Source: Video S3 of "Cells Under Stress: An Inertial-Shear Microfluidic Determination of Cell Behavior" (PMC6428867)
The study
The authors send single cells through a microfluidic cross-shaped junction, where flow stretches cells around a stagnation point, and measure cell shape with high-speed imaging. They compare flow rates, medium viscosities, two cell lines and an actin-disrupting drug.

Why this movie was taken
It is one of three example clips of HL60 human leukemia cells (non-adherent, no drug) in low-viscosity medium (about 1 cP, inertia-dominant flow), taken at different flow rates. Here the flow rate is 600 µL/min. Imaging is high-speed brightfield with a 10× objective; there is no fluorescent marker. A single view shows the junction of the PDMS channels, which are 35 µm wide and 25 µm high there. The study used 7,500 to 260,000 frames per second; the rate for this clip and its playback speed are not stated. No scale bar or clock is visible.

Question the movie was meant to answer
What happens to the shape and integrity of HL60 cells as they pass through the junction at this flow rate?

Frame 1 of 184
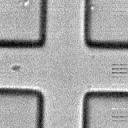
The system is a single HL60 cell, a human promyelocytic leukemia line that grows in suspension, meeting a sudden hydrodynamic load. Such cells are typically about 12 µm across and near-spherical, with a membrane held in excess folds over a contractile actin cortex, and a large nucleus filling much of the interior. In the junction, two opposed streams collide and leave through the two perpendicular arms. A cell carried to the stagnation point should be compressed along the inflow axis and stretched along the outflow axis.

At 600 µL/min in watery medium, inertia dominates, and a cell should cross in microseconds to tens of microseconds. Actin remodelling takes seconds, so any deformation should be essentially passive, set by the cortex, cytoplasm and nucleus. The experiment asks how far that structure stretches, and whether the cell stays intact.

No HL60 cell is recognisable in the junction or its arms yet, so this frame shows the unloaded starting state. The one dark speck, in a side arm, is smaller than an HL60 cell should be against the 35 µm channel; it is probably debris or a fixed mark, and whether it moves will tell. The still frame cannot reveal which arms carry the inflow.

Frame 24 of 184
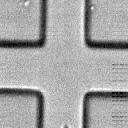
Two HL60 cells have crossed the junction in succession, showing that the left arm carries inflow and the upper and lower arms carry outflow. The first arrives nearly round, runs about 8 µm past the midline, is thrown back, and is then drawn out until it is about four times longer than wide, roughly 36 by 9 µm, as it leaves upward. It then bends into an S that leans one way and, a frame later, the other. Its cortex and interior have therefore not recoiled before it leaves view. The reversing bend probably reflects rotation of a slender, slack body in the inertial flow; active cortical remodelling would be too slow.

The second cell, also round on entry, stalls roughly 10–14 µm short of the midline, flattens only mildly, and is swept down as a shorter teardrop with its tapered end trailing. It thus missed the stagnation point, which probably explains its weaker stretch, though a stiffer cell is possible. The tip now leaving below is its tail.

Neither cell visibly breaks apart, although brightfield would miss small membrane tears. Two specks leave through the lower arm: one preceded both cells and the other came in along the left arm, so neither is evidence of rupture.

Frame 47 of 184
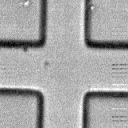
A third HL60 cell has been compressed, stretched and carried upward, but it deforms less than the first. It enters through the left arm nearly round, about 12–14 µm against the 35 µm channel, and crosses the midline by about 5 µm before being pushed back. Within about three frames it becomes a half-moon roughly 1.8 times longer than wide, flat on its downstream face, where it probably pushes into the opposing stream. It keeps lengthening in the upper arm, reaching about 2.3 times its width as a tapered wedge with a pointed tail, and its bulge changes sides. The load is therefore asymmetric, and part of it acts after the cell has left the stagnation region. The cell's momentum probably carried it past the midline, although a spiralling flow could do the same, and rotation could move the bulge.

The cell stays in one piece and shows no clear recoil before leaving view, consistent with passive deformation and shape recovery slower than transit. The two small specks now present came in along the left arm, so they are incoming debris, not fragments of this cell.

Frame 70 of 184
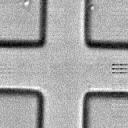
No HL60 cell is seen loaded in this interval, and the junction is empty again by its end. The gap probably reflects the random spacing of cells in a dilute suspension, so it says nothing about their mechanics. No visible residue of the three earlier cells remains on the walls or at the stagnation point. That fits non-adherent cells passing through without sticking, but does not prove their membranes stayed intact, since the flow would quickly wash fragments away.

Only small particles are seen. The two specks from the left inflow can be followed into the upper outlet, so they are incoming debris. Later a round particle, about 5–7 µm across, enters through the right arm, crosses to the far side of the midline, and leaves down the lower outlet. It shows directly that the right arm is the opposing inflow. It is too small for a typical HL60 cell, so it is probably debris or a cell fragment, perhaps an apoptotic body. It arrived from upstream, so it was not produced in this junction.

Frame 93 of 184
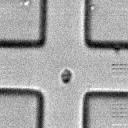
A fourth HL60 cell is now held near the stagnation point, where the two inflows cancel its forward motion while the outflow extends it. It enters nearly round through the right arm, again as the opposing inflow. It covers roughly 14–20 µm per frame on the way in, overshoots the midline by about 5 µm, swings back by about 10 µm, and then drifts only about 1 µm per frame toward the lower outlet. It is only a mild oval, about 9 by 12 µm, with its long axis along the outflow, far from the fourfold stretch of the first cell.

Both cells reached the centre, so missing the stagnation point cannot explain this weak response. Its length never exceeds about 1.4 times its width at any point on arrival, so no larger deformation was missed in this view. Its smaller size probably exposes it to a smaller stress difference, and a stiffer cortex or a dense, perhaps dying, interior could also contribute; its dark, granular look fits but does not prove the last. Its outline remains intact so far, with no visible fragments.

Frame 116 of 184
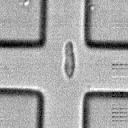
A fifth HL60 cell is now being drawn out across the stagnation point, showing how far an intact cell can yield under this load. It arrives round from the left and overshoots the midline before swinging back. Within about four frames it then goes from an oval about 11 by 18 µm to a spindle about 9 by 33 µm, nearly four times longer than wide, close to the first cell's stretch. Its lower end stays almost in place while its upper end extends into the outlet, so opposing outflows are probably pulling on both ends. If its volume is constant, this shape needs roughly 30% more surface than a sphere. A bilayer tears after stretching only a few percent, so the area probably comes from unfolding membrane reserves. The fuller lower part may hold the nucleus. No rupture is visible.

The fourth cell accelerates down the lower outlet as the same mild oval, about 10 by 13 µm, zigzagging a few micrometres across the channel, and leaves intact. It neither stretches further nor visibly rounds up. This supports a small, deformation-resistant cell but gives no measure of its recovery, and rotation could hide some elongation.

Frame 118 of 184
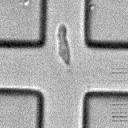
The fifth HL60 cell is changing from being stretched across the stagnation point to being carried out as a whole. It lengthens from about 33 to 37 µm, but most of that gain comes first, while its tail lags its leading end. Both ends then advance upward at nearly the same rate, about 8 µm per frame. The pull along the cell has therefore probably weakened as it leaves the strongest extension, with little sign of elastic recoil yet.

Its leading end shifts about 5 µm sideways, its front becomes a rounded knob above a slight waist, and its tail is cut obliquely. Uneven drag on a softened, slender body would explain this; inertial cross-slot flows can also spiral, though one view cannot show that here. The fuller region is now less distinct, so it does not confirm the nucleus's position.

The outline stays continuous. A faint speck behind the tail was probably carried in from the left inflow, so it is not good evidence of shed cytoplasm.

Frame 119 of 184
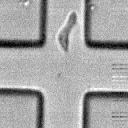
The fifth HL60 cell is now bending as it is carried out, rather than stretching further. Its body length along the curve stays near 37 µm, while its end-to-end distance shortens by about 2 µm. Its front swings about 10 µm across the outlet, nearly as far as it moves forward, while its rear bulge stays on the opposite side, giving a shallow S like the first cell's.

Transverse flow, perhaps the spiralling common in inertial cross-slots, probably carries the front sideways faster than the rear. The tail's slightly greater forward advance also allows some buckling. Either way, cortex and cytoplasm offer little bending resistance on this timescale. The fuller rear could hold the stiffer nucleus, but brightfield cannot confirm that.

The outline remains continuous, without clear recoil. The speck behind it travelled in along the left arm while the cell was still being stretched, so it is almost certainly incoming debris, not shed cytoplasm. It has crossed the midline and now swings back about 9 µm, opposite to the cell's front, which also fits a spiralling flow.

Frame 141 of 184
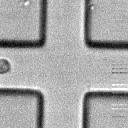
A sixth HL60 cell is entering through the left inflow arm, not yet loaded by the junction. Its visible part is rounded, about 14 µm across the channel, and only its upstream edge is still outside the view. At this size it should not be squeezed by the 35 by 25 µm channel, and its roundness suggests that channel shear alone barely deforms it, so cortical tension can still hold the shape. It travels close to the arm's midline, probably through inertial focusing, which should carry it near the stagnation point.

The fifth cell has left with no recovery seen, and no residue remains at the centre. The speck that followed it zigzags across the lower outlet and leaves. So small a particle has little momentum of its own, so its swings probably trace a spiralling flow that would also swing and twist cells. Other small particles, up to about 4 µm, then appear in both inflow arms, upstream of any stretched cell, and leave through both outlets. Debris is therefore arriving with the suspension.

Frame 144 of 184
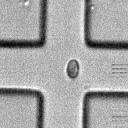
The sixth HL60 cell has met the opposing stream and is being flattened along its direction of travel. It stays almost round, about 14–17 µm across, until it enters the junction. In the next frame interval it shortens along the inflow axis to about 11 µm and lengthens along the outflow axis to about 18 µm. This sudden shape change fits a soft body passively yielding to steep deceleration of the fluid.

Its centre now lies about 7–8 µm beyond the midline. This supports the overshoot seen in the third cell, although an offset stagnation point would look similar. Its outline area shrinks by only about an eighth; if its volume is constant, it may bulge slightly in depth too, though motion blur while it travelled fast and focus changes could account for that much.

The cell remains continuous. A speck carried in from the right, hugging the wall, is incoming debris unrelated to it.

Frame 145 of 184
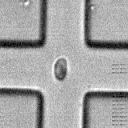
The sixth HL60 cell is being pushed back by the opposing inflow while the outflows begin to stretch it. Its centre returns about 10 µm, crosses the midline and now lies roughly 3–4 µm on its entry side, yet shifts less than 1 µm along the outlets. This reversal argues against a simply offset stagnation point. Momentum-driven overshoot and rebound would explain it, but so would a spiral vortex carrying the cell across and back.

The cell lengthens from about 18 to 20 µm along the outflow axis while staying 10–11 µm wide, reaching an aspect ratio near 1.9. Its side facing the right inflow is flatter and its opposite side bulges, resembling the third cell's half-moon and probably reflecting uneven pressure on a compliant cortex.

Its outline area recovers by roughly an eighth. The earlier loss may therefore have been a brief bulge in depth, now reversing, but the simultaneous loss of the sharp rim means focus could explain it. The lower end looks denser, though this cannot be assigned to the nucleus. The outline remains continuous.

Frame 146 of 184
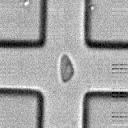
The sixth HL60 cell is being pushed back through the midline by the left inflow while both outlets keep stretching it. Its centre moves about 5 µm and now lies only 1–2 µm beyond the midline. This second reversal could be leftover momentum damped by viscous drag, or a spiral vortex carrying the cell from side to side; simulated rigid particles entering a vortical cross-slot near its centre also swing back and forth (PMC10372015).

The cell lengthens from about 20 to 24–25 µm, reaching roughly twice its 12 µm width. Its upper end advances about 3 µm and its lower end about 1 µm the other way, direct evidence that opposing outflows pull on both ends. Its flat face has switched to the left and its bulge to the right, below mid-length. The flat side thus again faces the stream driving it, as expected of a compliant cortex under uneven pressure, although rotation about its long axis could look similar.

The dense lower end has largely faded, weakening any nuclear reading; a faint oblique internal boundary could be a nuclear edge, fold or optical effect. No break in the outline is visible.

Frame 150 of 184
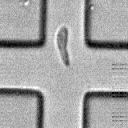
The sixth HL60 cell passes from being pulled at both ends to being swept out whole, and its stretching nearly stops. It lengthens from about 24–25 to 34–35 µm, gaining roughly 3 µm per frame until the last interval, when the gain falls to about 1 µm. At first its lower end stays put while the upper end advances; by the end both move upward about 8–9 µm per frame, so little extensional pull remains, as in the fifth cell.

The half-moon becomes a nearly symmetric spindle, then bends with a fuller front and a slender tail. The front shifts back across the midline while the tail lags, probably from transverse flow acting on a compliant body. The nucleus could fill the front, though uneven strain could also make this shape.

The outline stays continuous, without clear recoil. Before bending, the cell swung to about 5 µm beyond the midline, and its successive swings across the junction have shortened from about 11 to 8 to 6 µm. They are therefore damped, as in simulations of a rigid particle in a vortical cross-slot (PMC10372015), but the cell is swept out before it can settle at the stagnation point.

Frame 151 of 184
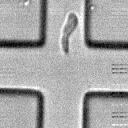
The sixth HL60 cell is now bent and carried out rather than stretched further, as the fifth was. Its front and tail both advance about 10 µm up the outlet, slightly faster than before, while its length along the curve stays near 35 µm. Little net extensional pull therefore remains, yet there is no visible elastic recoil.

The cell's fuller front swings roughly 8–9 µm across the midline while its tail shifts only about 1 µm the other way, turning the body into a lopsided, shallow S. Transverse flow, probably part of an inertial spiral, would carry the front sideways before the tail; rotation about the long axis could contribute.

The front stays about 8–9 µm wide and the tail about 5 µm, with a sharper step between them. This persistence modestly favours a stiffer nucleus in the front, although uneven stretching could leave the same shape. The outline remains continuous, with no visible shed material.

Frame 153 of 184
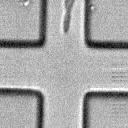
The sixth HL60 cell is carried up the outlet still elongated and now probably turns about its long axis. Its tail stays near the midline and advances about 9–10 µm per frame, while its fuller front swings roughly 10 µm to the opposite side. The part just ahead of the tail then leans back by 3–4 µm. A bent body spun by an inertial vortex would look this way, so rotation now seems more likely than sideways drag alone, although one view cannot prove it.

The step behind the front becomes a neck, narrowing from about 5 to 3–4 µm but staying about 17 µm from the tail tip. It therefore travels with the cell, perhaps marking where the nucleus ends and softer cytoplasm begins; a flattened region seen edge-on could look similar. The neck remains continuous, so the cell has not visibly split. At least 37 µm was in view before the front left, so there is still no recoil.

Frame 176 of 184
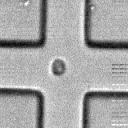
A seventh HL60 cell has crossed the junction from the right inflow and is just beginning to be loaded. It enters nearly round, slightly longer along its direction of travel, and within about one frame of reaching the junction it becomes a mild oval, about 12 by 15 µm, longer along the outflow axis, as expected if the colliding inflows compress it. Its centre already lies about 5 µm past the midline, almost level between the outlets, so like the earlier cells it overshoots into the opposing stream. The change of long axis favours early loading over a fixed oval shape, although rotation could contribute. Its outline is smooth and continuous; its mottled interior does not identify a nucleus.

The sixth cell left without visible recoil or splitting; its neck was still continuous when it passed out of view, and its tail followed. A small rod-like particle, about 3 by 6 µm, later came in through the right arm, turned over in the junction and left down the lower outlet. It arrived from upstream and away from the sixth cell's path, so it is incoming debris and not evidence of rupture.

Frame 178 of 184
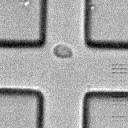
The seventh HL60 cell keeps moving into the left inflow, is thrown back, and escapes toward the upper outlet without the long stretch of the fifth and sixth. It first moves about 6 µm farther left, against that inflow, then returns about 10 µm toward the midline. Its upward step grows from about 4 to 10 µm, so it soon leaves the stagnation region. Unlike the sixth cell, it never hovers between the two outlets, and this short exposure probably limits its stretch.

The cell stays about 11 by 15 µm during overshoot, then becomes a tilted oval about 12 by 17 µm, longest across the outlet. In-plane rotation alone cannot explain the extra length. Shear during reversal, or rotation in depth exposing a hidden long axis, probably contributes. Its larger, fainter outline could mean flattening in depth, though focus may contribute. The brief dark inner region on its right cannot be assigned to the nucleus. The outline remains continuous.

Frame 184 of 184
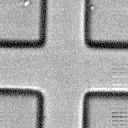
The seventh HL60 cell is drawn out in the outlet instead of at the stagnation point, then leaves intact. Within two frames it changes from an oval lying across the outlet to a teardrop about 11 by 20 µm along it. In the second step its front advances about 16 µm and its tail only 10 µm, so accelerating outflow probably stretches the passive body as it turns. Its tapered tail trails, like the second cell's, which supports a brief, off-centre load as the cause of that shape. The tail keeps its taper until it leaves, so full recovery is not seen here.

A particle then enters from the left and turns toward the lower outlet along the wall, so it is incoming debris. The junction ends empty.

Across seven cells, stretch ranged from slight to nearly fourfold without visible breakup. Trajectory probably explains much of this spread, with size and stiffness contributing; brightfield cannot exclude small membrane tears or later death.

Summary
The junction loads suspended HL60 cells by colliding two inflows (left and right arms) and pulling the cells toward two outlets (up and down). The clip has no clock, so times are frame numbers. Seven cells crossed; the junction was empty at frames 1 and 184. Cells one to three passed by frame 47: the first became about four times longer than wide (12), the second stalled short of the midline and left as a teardrop, the third became a half-moon and then a wedge. The small fourth cell stayed a mild oval near the stagnation point (93). The fifth reached nearly four times its width in length (116–118), then bent as it left (119). The sixth was flattened (144), swung back and forth, lengthened to about 35 µm by 150, then bent (151–153). The seventh entered from the right, overshot, escaped early and left as a teardrop (174–182). Such fast deformation is probably passive. At flows above about 400 µL/min the same group infers breakdown of the cell's internal structure, leaving mainly viscous resistance (PMC7039955); this clip cannot show that directly. Placement in the flow, size and stiffness probably set the extent.

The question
The movie answers the shape question clearly for these seven cells, but the integrity question only partly. HL60 cells enter nearly round, flatten along the inflow axis (144), then stretch along the outflow axis, from slightly (93) to about fourfold (12, 117). The three most stretched cells leave bent, without clear recoil; in a much gentler flow HL60 cells took about 3.5 ms to relax (PMC7039955), probably far longer than this transit. No cell visibly broke apart, and none visibly stuck, although the study places visible rupture just beyond this flow rate. The specks seen near cells could be followed in from the inflows, including the one behind the fifth cell, and the sixth cell's neck was still continuous when it left view. Brightfield cannot exclude small membrane tears or later death. Seven cells and no other flow rate in this clip also prevent a claim about how flow rate changes the response.

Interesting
First, the fourth cell resisted stretching although it lingered near the stagnation point, never exceeding about 1.4 times its width. It could be small, stiffer, or dying with a condensed interior. I am fairly sure of its weak response, but not of the cause. Viability, DNA and caspase dyes, with size-matched cells, would test this.

Second, cells swing across the midline and twist as they leave, and a small speck behind the fifth cell zigzags in the same way (118–124). A spiral vortex, known in inertial cross-slots (PMC10372015), probably contributes as well as the cells' own momentum. Confidence is moderate, with one view. Tracer beads and a side view would test it. The sixth cell's wide front and neck could mark a stiffer nucleus or a flattened body turning edge-on; strobed nuclear fluorescence would separate these.

Third, the fifth cell's spindle would need roughly 30% more surface than a sphere of equal volume, suggesting unfolded membrane reserves. Confidence is moderate, since depth was not measured. Membrane-impermeant dye in the medium would reveal tears, and hypotonic swelling, which uses up folds, should limit stretch or increase leakage.

